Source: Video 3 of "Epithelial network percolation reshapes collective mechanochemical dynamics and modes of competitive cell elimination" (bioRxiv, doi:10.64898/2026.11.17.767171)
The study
The authors mix control and DNA-damaged MDCK (dog kidney epithelial) cells in monolayers and follow ERK signalling, cell motion and cell competition by live imaging. Damaged cells were treated with mitomycin C for 1 h and washed ("MWO"); control cells were treated with DMSO and washed ("DWO").

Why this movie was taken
It belongs to a series in which DWO clusters of different sizes are surrounded by MWO cells. DWO cells were grown in the holes of a stencil, the stencil was removed, and MWO cells were seeded around them. Here the typical cluster size (square root of area) is about 220 µm. DWO cells carry a nuclear ERK FRET biosensor (EKAREV-NLS): hue shows the FRET/CFP ratio, i.e. ERK activity, and brightness shows FRET-channel intensity. No colour bar is printed; warmer hues probably mean higher activity. MWO cells (Lifeact-mCherry) are magenta. Single panel, confocal; printed clock 0 to 600 min, 61 frames, so about 10 min apart. Scale bar 100 µm.

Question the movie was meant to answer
How does ERK activity in DWO cells vary over space and time in clusters of this size surrounded by MWO cells?

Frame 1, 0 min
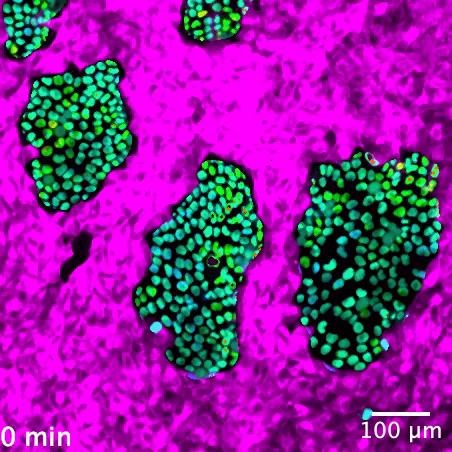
This is a mosaic epithelium in which islands of undamaged DWO cells sit within a nearly continuous sheet of MWO cells, whose DNA was crosslinked by mitomycin C. ERK is read out only in the DWO nuclei: when ERK phosphorylates the sensor, FRET rises, so the ratio reports kinase activity cell by cell. The dark space between nuclei is mostly unlabelled DWO cytoplasm, not empty substrate. In other MDCK sheets, stretch and EGFR-ligand release pass ERK activation from neighbour to neighbour as waves that coordinate contraction and migration. Here the question is whether contact with damaged neighbours organises ERK activity in a healthy cluster, and whether it stays at the border or reaches the core.

At the start, ERK is low to moderate in most DWO cells, assuming warmer hues mean higher activity. More active cells form small patches, both in the interior and along parts of the border, notably the upper right of the largest cluster; no continuous active rim or wavefront is evident. Extreme ratios at the centres of the brightest nuclei are probably clipped signal, and those in border fragments probably debris, so neither should be read as ERK. A few enlarged, dim, diffuse patches are probably mitotic cells whose sensor has spread from the nucleus, though out-of-focus cells are possible. One still frame cannot show whether the active patches are travelling.

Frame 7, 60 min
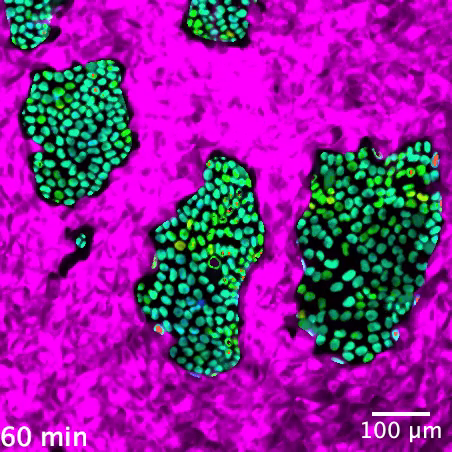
ERK activity now looks like pulses handed from cell to cell rather than a fixed pattern. In the largest cluster, activation appeared in a few core cells at 10–20 min, then in cells nearer the left border, and peaked in a row of border cells at 40–50 min. By 60 min most of that row had relaxed. The front covered very roughly 100 µm in 30 min while nuclei moved far less, so signalling is probably being relayed, not carried by migrating cells. Its pace is near the few µm/min of ERK waves in other MDCK sheets, where mechanical pulling and EGFR-ligand release drive the relay.

This pulse ran outward, so contact with MWO cells did not evidently start it. Elsewhere in the cluster, new active patches arose near the upper left and upper right borders. In the middle cluster, activity extended from the right side across the interior, whereas the left cluster became quieter. Clusters are therefore not synchronised, and their outlines changed little.

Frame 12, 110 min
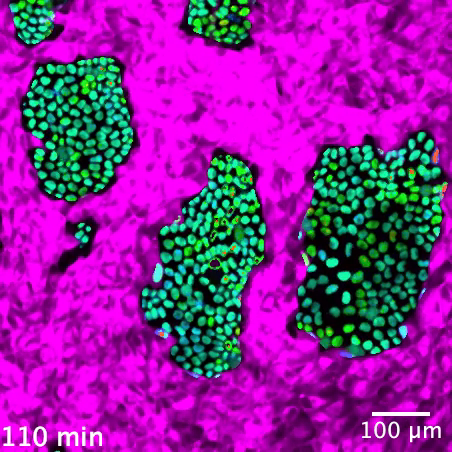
Repeated ERK pulses are now sweeping through the DWO clusters, with cells switching off again behind each one. In the left cluster, which I had called quieter, activity near the upper left at 60 min reached the left border at 70 min and the lower-left interior by 90–100 min, then faded by 110 min. It covered roughly 100 µm in 30 min, close to the first pulse's pace, but ran partly along the border, so outward travel is not a fixed rule.

In the largest cluster, the upper patches died down by about 80 min as core cells became moderately active. Activity then appeared at the upper-left border and in the lower interior at 100 min, and at the lower-left border at 110 min. This could be an outward relay, but 10-min sampling cannot exclude separate local starts.

The middle cluster stays more active on its right side, while a top cluster brightens late. Damaged neighbours have not imposed a lasting active rim, and cells probably become excitable again after each pulse.

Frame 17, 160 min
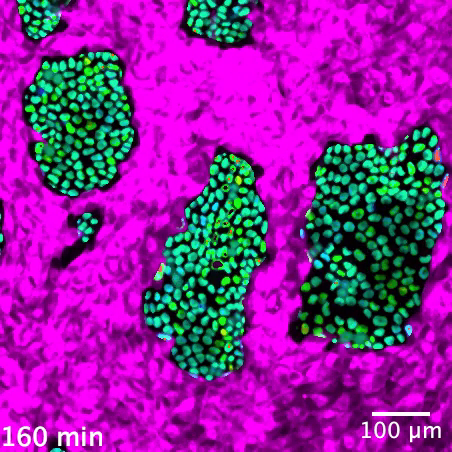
The highest ratios so far appear in a pulse that crosses the largest cluster from core to border, although it recruits a smaller share of cells than the 40 min peak (about a fifth against a third). It began at 120 min in a few lower-core cells; by 130 min adjoining cells with large, widely spaced nuclei had switched on, and at 140–150 min active cells appeared toward the lower-left border and bottom, where some had already fired at 110 min. By 160 min most had relaxed, leaving scattered activity near the bottom. Covering very roughly 100 µm in 20–30 min, it supports an outward relay.

A group of neighbouring nuclei divides at the same site. One large nucleus lost its outline at 120 min and others beside it by 130–140 min, including one of the nuclei with the highest ratio, and about five nuclei had become nine by 160 min. Breakdown in such quick succession suggests a multinucleate cell or closely synchronised neighbours. In MDCK cells the EKAREV-NLS ratio rises just before mitosis because CDK1 also phosphorylates it [PMC8548211], so the most extreme readings are probably not ERK alone; the ordered spread into nuclei that stay intact still favours ERK signalling.

In the left cluster, activity shifted among the left border, upper right and centre. The top cluster quietened, and the middle cluster became more active along its lower right.

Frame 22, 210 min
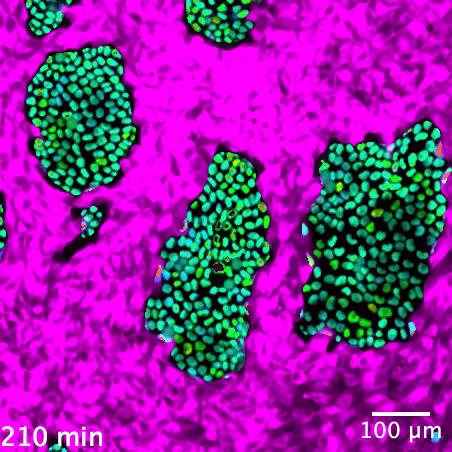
ERK activation now comes as smaller, separate episodes instead of another sweep across the largest cluster. A crowded left-centre group, near the earlier division site, switched on at 170–180 min. Cells nearer the left border followed at 190–200 min as the group relaxed, consistent with a short outward relay. A patch near the upper right border persisted from 170 to about 190 min and then faded without visibly invading the core. By 210 min activity had gathered in lower cells near the bottom border, after scattered activation just above them. Some patches therefore travel while others stay local, perhaps because recently active neighbours are refractory.

The diffuse bottom patch became distinct nuclei again by 190 min, and new patches appeared elsewhere, suggesting continued division.

In the middle cluster the right half stayed the more active side, with roughly a fifth to a quarter of its nuclei on against well under a tenth on the left; a few lower-left cells fired at 170 min and the bottom tip at 210 min. The top cluster reactivated from 190 min, while the left cluster showed brief border and interior patches. Contact with MWO cells still produces no uniform rim response.

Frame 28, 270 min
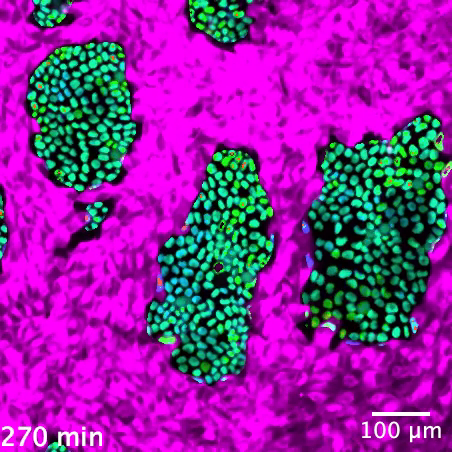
ERK signalling in the largest cluster is now passing in more than one direction, so the outward bias I described is a tendency, not a rule. The active bottom group peaked at 220 min, then cells above it toward the right interior switched on at 230 min as it relaxed, consistent with a short inward relay. Left-centre core cells fired at 230–240 min and were mostly quiet by 250 min. Lower-left border cells followed at 260–270 min, roughly 65 µm away, but with few active cells in between, so a relay or a separate start is possible. The upper right cells became active last, though clipped signal in the brightest nuclei exaggerates this patch.

Within the core, sensor dispersed at 230–240 min and crowded small nuclei appeared beside it by 250 min; a neighbouring patch was still dispersed at 260–270 min, again suggesting division of a group of nuclei.

At the lower-left corner of the largest cluster an MWO cell has pushed in between the corner and the bottom edge, so the boundary is being reshaped here while it stays nearly still elsewhere.

The middle cluster kept its lopsided pattern, with the right half about three or more times as active as the left. The left cluster shifted activity from its left interior to its upper right side.

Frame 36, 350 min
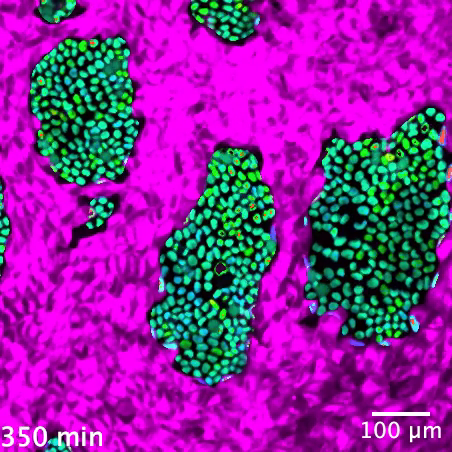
ERK pulses keep arising inside the clusters, and in the largest one they again gather around a dividing site. As the lower-left border group relaxed, lower-right interior cells switched on at 300–310 min beside a group of large nuclei whose sensor was dispersing: two separate nuclei lost their outlines first, and by 310 min the patches had merged. Activity beside them then thinned, and by 350 min crowded small nuclei lay there, about fifteen where there had been nine or ten. Some of these new nuclei then read active. Mitotic shape change may stretch neighbours and trigger ERK, but coincidence remains possible. A separate upper-right patch strengthened from 340 min, with scattered active cells extending into the core.

In the left cluster, activity moved from centre-left at 280 min to the lower-left interior at 300 min, consistent with a relay. In the middle cluster the right half held the brightest cells, at 310–330 min, while the left half stayed mostly quiet.

The lower-left notch of the largest cluster, already filled by an MWO cell, keeps its wedge. A small DWO nuclear fragment at the adjoining corner shrank to a speck by 280 min and vanished by 300 min, so loss or retraction of DWO cells contributes to the indentation.

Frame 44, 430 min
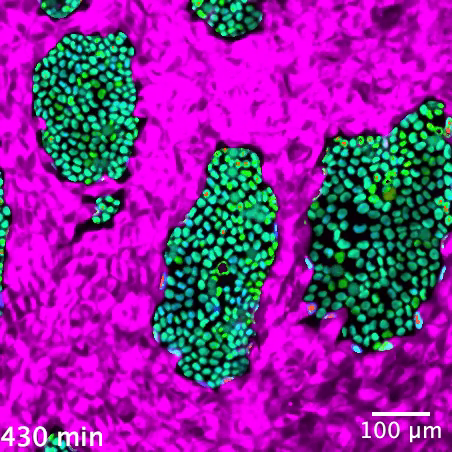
ERK activity in the largest cluster lingers just inside the upper border instead of launching another sweep. The upper-right patch weakened after 360 min as a group deeper in the upper interior strengthened at 380–400 min; this thinned by 420–430 min without a clear front reaching the lower core. Clipped signal inflates the ratio in the brightest nuclei here, but dimmer neighbours show the same excess, about 14% active against 6–8% elsewhere in the cluster. Repeated firing or sustained local input could explain such persistence.

At this group's lower edge, one nucleus with a high ratio at 420 min was apparently replaced at 430 min by a rounded, dim, diffuse cell that still reads high. This looks like mitotic entry, though death is possible. It fits the CDK1 caveat: high ratios within dividing cells may not be ERK, while active intact neighbours more probably are.

The middle cluster's quiet left interior switched on briefly at 390–400 min, beside dispersing nuclei, and relaxed by 420 min; the right half remained the more active side overall. In the left cluster, cells around a rounded MWO bulge in the left border and in the lower interior fired at 370–420 min, then quietened. Boundaries changed slowly.

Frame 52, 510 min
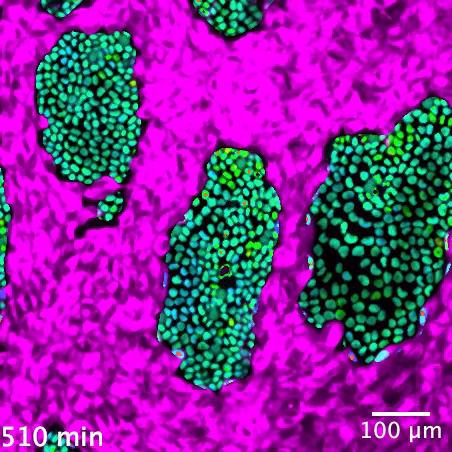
The largest cluster now produces its clearest inward ERK pulse, and it starts at the border. After scattered activity in a few cells nearby, a group at the lower-left border beside the notch switched on together at 470 min. Deeper neighbours joined at 480 min, and by 500 min the most active cells lay well inside while the border group had relaxed; little remained by 510 min. Covering very roughly 80 µm in 30 min, it fits a relay, so contact with MWO cells, or mechanics at that edge, could start a pulse locally.

The DWO cells flanking the notch also moved outward, and the cluster's bottom edge advanced, by about 10 µm in places. The notch therefore probably reflects growth or migration of its flanks, not only retraction. In other MDCK sheets, cells migrate against the direction of ERK waves, so an inward wave with outward spreading fits, though cause is unproven.

In the middle cluster, a left-interior group fired at 440–450 min and was mostly quiet by 460–470 min; activity rose along the upper right at 450–480 min, then concentrated toward the top by 500–510 min. The left cluster stayed mostly quiet.

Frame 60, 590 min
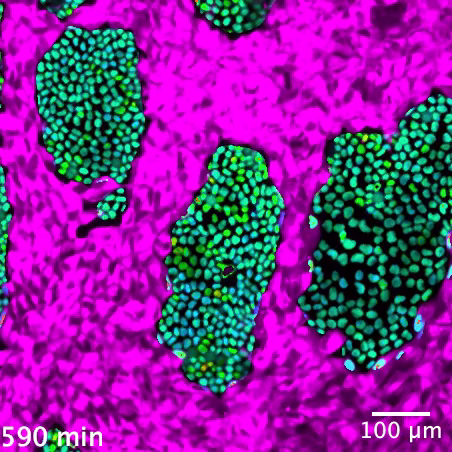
DWO cells at the left cluster's border fire just as a wedged MWO cell disappears. A rounded MWO bulge had indented this border for hours. At 540 min the DWO cells touching it switched on together; at 550 min they and deeper neighbours were still active while the bulge shrank, and by 560 min the bulge was gone, the border was nearly straight and ERK had relaxed. Activated DWO cells may spread into the indentation and help displace the damaged cell, but the bulge could have retracted on its own, and this is one event. Elsewhere in this cluster, upper-right interior cells fired on and off from 550 min, and a lower-left group brightened around a dispersing nucleus by 570–590 min.

The middle cluster fell to about 5–7% active cells at 550–570 min after activity on its right border faded, then brightened across its upper interior at 580 min. At 590 min those cells had partly relaxed and cells at the left border, about 40 µm beyond the nearest earlier ones, were most active, consistent with a short relay to that border but not with one continuous crossing from the right. A group near the bottom tip also intensified.

The largest cluster's upper-right patch faded after 520 min, leaving scattered cells and a late group at the top border. Its edge shifted by up to about 10 µm in places; the other clusters advanced only about 2 µm on average. No uniform active rim forms.

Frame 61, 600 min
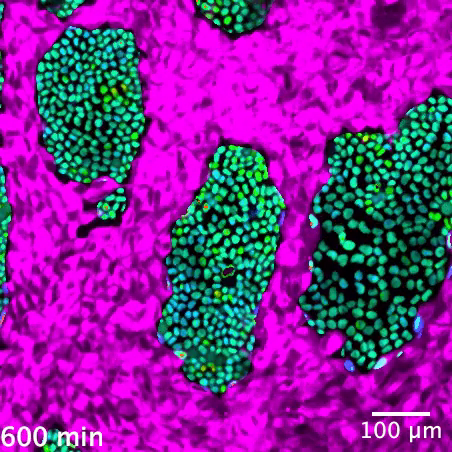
The middle cluster's border response is brief: the left-border group that was most active at 590 min has almost entirely relaxed, as have the upper interior cells, so contact with MWO cells does not hold ERK on. The MWO sheet shows no sensor signal, so whether anything passes into it is unknown. Some activity persists at the top, and the bottom group has thinned.

In the left cluster, the lower-left group mostly switched off while upper-right interior cells fired strongly again; that site had been active on and off since 550 min, so this looks like repeated local firing, not a signal arriving from the lower left.

In the largest cluster, the top-border group lingers. Near the right edge of view, a nucleus has given way to a diffuse sensor patch, probably mitotic entry, and intact neighbours just turned on. Such pairings are occasional: over the whole movie, cells around newly dispersing nuclei were no more often active than cells elsewhere in the same cluster.

Over 10 h, DWO cells produced recurrent, unsynchronised pulses, local or travelling inward or outward, which thinned with time: active cells fell from about 23% to 6% in the largest cluster and from 14% to 6% in the left one, while nuclei multiplied by about half. MWO contact imposed no lasting active rim, although borders sometimes started pulses.

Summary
DWO cells form healthy epithelial islands within a sheet of DNA-damaged MWO cells, and their nuclear sensor reports ERK activity cell by cell. Over 10 h, the islands produced repeated, unsynchronised ERK pulses on a mostly low background, with about a tenth of nuclei active at a time. In the largest cluster, activation moved from the core toward the left border at 10–50 min and toward the lower-left border and bottom at 120–160 min. From 170 min, smaller local episodes mixed with short relays, and activity lingered near the upper border at about 340–430 min. At 470–500 min a pulse started at the lower-left border and ran inward. The middle cluster stayed lopsided, its right half two to four times as active as its left for most of the movie, until a broad activation at 580–590 min reached the left border. Pulses thinned with time: active cells fell from about 23% to 6% in the largest cluster and 14% to 6% in the left one. Fronts moved roughly 3–5 µm/min, against 2.5 µm/min reported for MDCK waves [PMC7935486] and about 0.15 µm/min for nuclei here, so neighbours probably relay the signal; in other MDCK sheets, EGFR ligands [PMC8548211] and cell stretch do this. Nuclei multiplied by about half and became more crowded while cluster edges shifted slowly.

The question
This movie answers it largely. ERK activity in these roughly 220 µm clusters varies as transient patches and short travelling pulses; a cell usually stays active for only 10–20 min. Direction is mixed: outward at 10–50 and 120–160 min, inward at 220–230 and 470–500 min, and with no net preference once cluster shape is allowed for. Border cells were about as active as core cells (roughly 11–13% against 8–17%), and no lasting active rim appears, so contact with MWO cells is not sufficient for sustained activation, although borders can start pulses. In the companion movie of roughly 600 µm clusters, if the hue scale is shared, ratios sit higher and single cells vary more over time (about 1.6-fold in hue spread). Small islands therefore seem damped, which would fit a quieting influence of the MWO boundary, but without small islands lacking MWO neighbours this movie cannot separate boundary from size.

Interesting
First, groups of adjacent nuclei lose their outlines within 20–30 min and become about twice as many small nuclei (five to nine at 120–160 min, nine or ten to fifteen at 290–350 min). Multinucleate cells or synchronised neighbours could explain this. Nearby ERK activity sometimes coincides, but across about fifty such sites neighbours were no more active than elsewhere, and CDK1 can raise this sensor's ratio before mitosis [PMC8548211]. Fairly sure of division, unsure of its form. Membrane and chromatin markers and a CDK1-insensitive ERK reporter would test this.

Second, an MWO bulge indented the left cluster's border for hours; the DWO cells touching it fired together at 540 min and it was gone by 560 min. Activated DWO cells may displace the damaged cell, but this is one event. Imaging many such contacts in depth, with EGFR or MEK inhibition, would test it.

Third, in the left cluster nuclei rose by more than half and shrank by about a third in projected area while its outline grew only about a tenth, and ERK pulses became rarer. Crowding is clear; that crowding or confinement by MWO neighbours damps ERK is a guess. Ablating adjacent MWO cells to give the cluster space would test it.

